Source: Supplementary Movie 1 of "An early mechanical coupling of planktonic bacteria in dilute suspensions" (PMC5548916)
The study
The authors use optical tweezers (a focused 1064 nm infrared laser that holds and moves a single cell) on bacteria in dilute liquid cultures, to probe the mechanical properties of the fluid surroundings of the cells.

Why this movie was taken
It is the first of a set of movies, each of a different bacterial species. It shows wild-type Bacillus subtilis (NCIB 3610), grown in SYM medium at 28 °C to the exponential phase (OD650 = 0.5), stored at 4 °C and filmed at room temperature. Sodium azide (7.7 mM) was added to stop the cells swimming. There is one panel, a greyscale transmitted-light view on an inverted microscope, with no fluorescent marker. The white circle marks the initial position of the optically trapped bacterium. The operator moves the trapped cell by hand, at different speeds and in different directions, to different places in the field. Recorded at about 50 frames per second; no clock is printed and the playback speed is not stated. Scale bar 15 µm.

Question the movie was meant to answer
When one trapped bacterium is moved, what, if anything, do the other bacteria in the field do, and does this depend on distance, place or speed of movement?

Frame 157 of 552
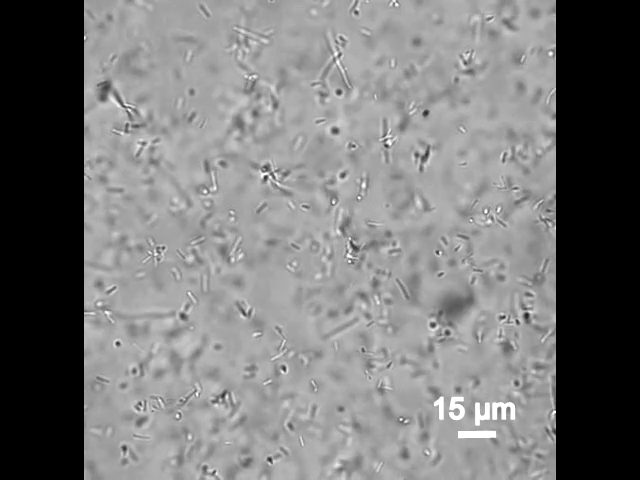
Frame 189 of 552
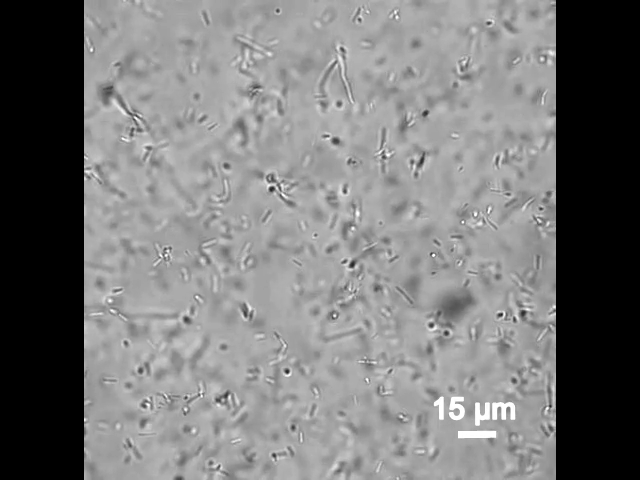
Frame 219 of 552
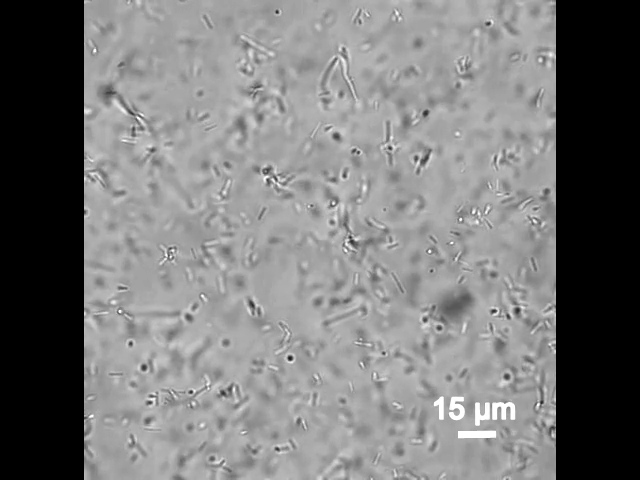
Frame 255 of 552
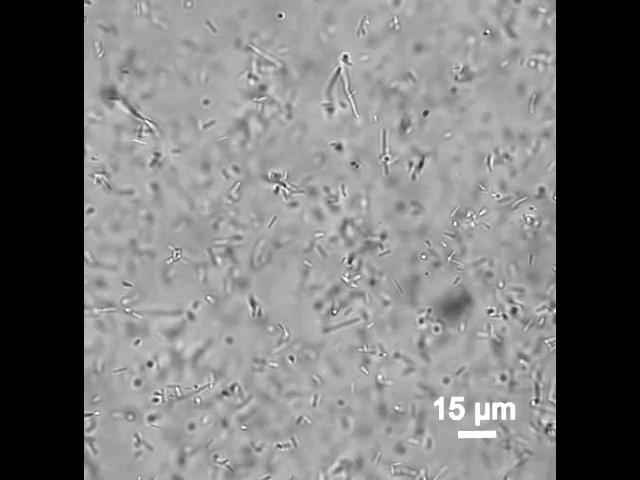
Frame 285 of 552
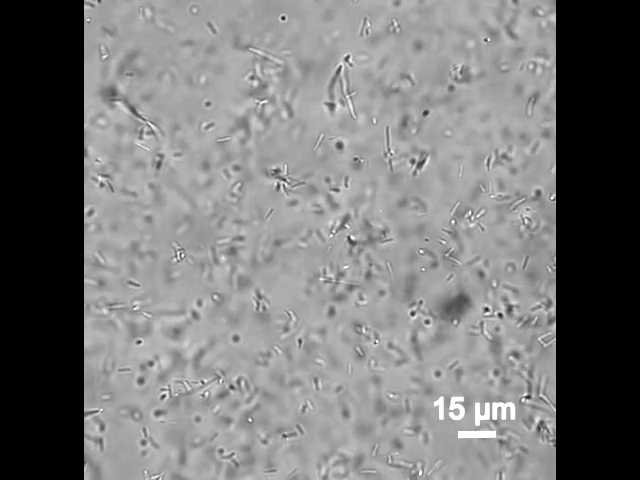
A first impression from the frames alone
Distant cells are mechanically coupled to one trapped cell, with a response that depends on drive speed. Seen: cells tens of micrometres away follow the trapped cell. In slow strokes they typically move 1 to 2 µm (some 4 to 7 µm) and reverse four to six frames late. In fast strokes of the same length they swing about 0.8 to 1.3 µm and reverse almost with it. Established: inertia-free Newtonian flow gives the same displacement at any speed and no lag, and a micrometre-sized cell drags distant cells only weakly. Inference: nearly invisible viscoelastic material already joins exponential-phase cells in dilute liquid. Confounds: the fast strokes come later, and the grip on the adjoining rod cluster may have changed.

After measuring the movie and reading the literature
Slow-moving trapped cell drags distant bacteria further
In one field of Bacillus subtilis, when a laser-held cell was swept ten times faster over the same 46 µm path, 127 of 131 tracked spots 25–100 µm away moved less, about half as far, and with little delay; this was seen at a single slow-to-fast switch and was not reproduced in the one other species measured.

What cannot be settled comes first. There is one slow-to-fast switch, in one field of one species; speeds are not interleaved and no free bead in clean medium is shown. In E. coli, the one other movie measured, the amplitude effect does not clearly repeat: median ratio 0.78, 57 of 85 patches smaller when fast, and cells at 25–45 µm moved more.

Within the Bacillus field the observation is firm. The laser-held cell follows a sinusoid of ±23 µm, with a period of 75.4 and then 7.5 frames. At 45–65 µm the swing falls from 1.58 to 0.89 µm. In all, 127 of 131 patches 25–100 µm away move less when the sweep is fast, and so do 16 of 16 separate blocks, whichever drift is removed. The change comes with the first fast stroke and then stays. Cells also trail slow sweeps, by about 12–23°, and fast ones by about 3°. This lag is less uniform: 89–109 of 131 patches show it, depending on the drift model, and single turns range from nothing to about seven frames.

The interpretation is only partly supported. Newtonian flow alone would give no speed dependence or lag; neither would a uniform linear viscoelastic fluid when the probe's path is prescribed. Following over tens of micrometres is not in itself proof of a network: a point force swept over 46 µm in plain fluid reproduces the fast pattern with an effective radius of 0.7–1.1 µm, roughly one cell. The slow strokes need 1.2–2.3 µm, plus lag, and cells creep back after the stop. I infer that a slow cell drags extra, slipping cells or material. A chance change of grip at the switch remains open, and no material is seen.

The paper already reports long-range coupling, and its caption says neighbours responded differently to high and low frequency, without direction or size. Its figures opened here (Figs 2 and 4, Supplementary Figs 16–18) do not plot it. Its bead control held the probe bead in a weak trap, yet a small peak at the drive frequency is visible, so it does not bound flow-driven motion of a free particle. Against a purely hydrodynamic view, free pairs moved more than one-cell flow predicts.

The nearest other paper opened drives one bead in a keratin network and reads neighbours' amplitude and phase (PMC4901545). What is left as new is a measurement: direction, size, lag and a hydrodynamic baseline for an effect the authors named. The mechanism is untested.

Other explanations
1. Change of grip or load at the switch unrelated to speed, about 20%. For: a single switch, slow first; no repeat in E. coli. Against: immediate, stable over five cycles, lag drops together. Not excluded.
2. Network sliding through solvent or slipping across the whole field, about 15%. For: lag when slow; ratio falls weakly with distance (Spearman -0.28). Against: near-uniform ratio, pattern fits incompressible flow.
3. Uniform linear viscoelastic fluid, the first reader's implicit model, about 7%. For: small elastic modulus in the bead data. Against: with the probe's path prescribed, such a fluid gives the same ratio at any frequency and no lag (established theory).
4. Newtonian hydrodynamics alone, about 3%. Explains the fast strokes, not the slow excess or lag.
5. Tracking, drift or video artefact, about 3%. Against: four drift models agree on amplitude; 16 of 16 blocks; noise floor tenfold lower.
6. Laser-heating flow, about 2%, not tested; could add lag when slow but not the halved in-phase part.

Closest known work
PMC5548916 (source, opened): same movie, states coupling and a different response at high and low frequency. What is left: direction, size and lag, and the hydrodynamic baseline. PMC4901545 (opened in passages): optically driven bead in a keratin network, amplitude and phase of neighbours, at micrometre distances; same kind of measurement, different material, not bacteria. PMC9440072 (abstract only): strain-spread maps in DNA–microtubule blends. PMC5451080 (abstract only): mucus response depends on strain scale. Five searches found no other bacterial dilute-culture case.

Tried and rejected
Went against my reading: E. coli ratio near 1 and above 1 at 25–45 µm; slow lag not larger in 22–42 of 131 patches depending on drift model; Supp. Fig. 18 amplitudes larger than one-cell flow predicts. Discarded: fast lag of 43° in a check (phase-reference error, corrected); brightest-spot tracking that jumped. Withdrawn from my first version: that the bead control argues against hydrodynamics (its probe was held). Rejected: gradual ageing, repeated frames, whole-field drift. No later slow epoch in the main movie to test order.

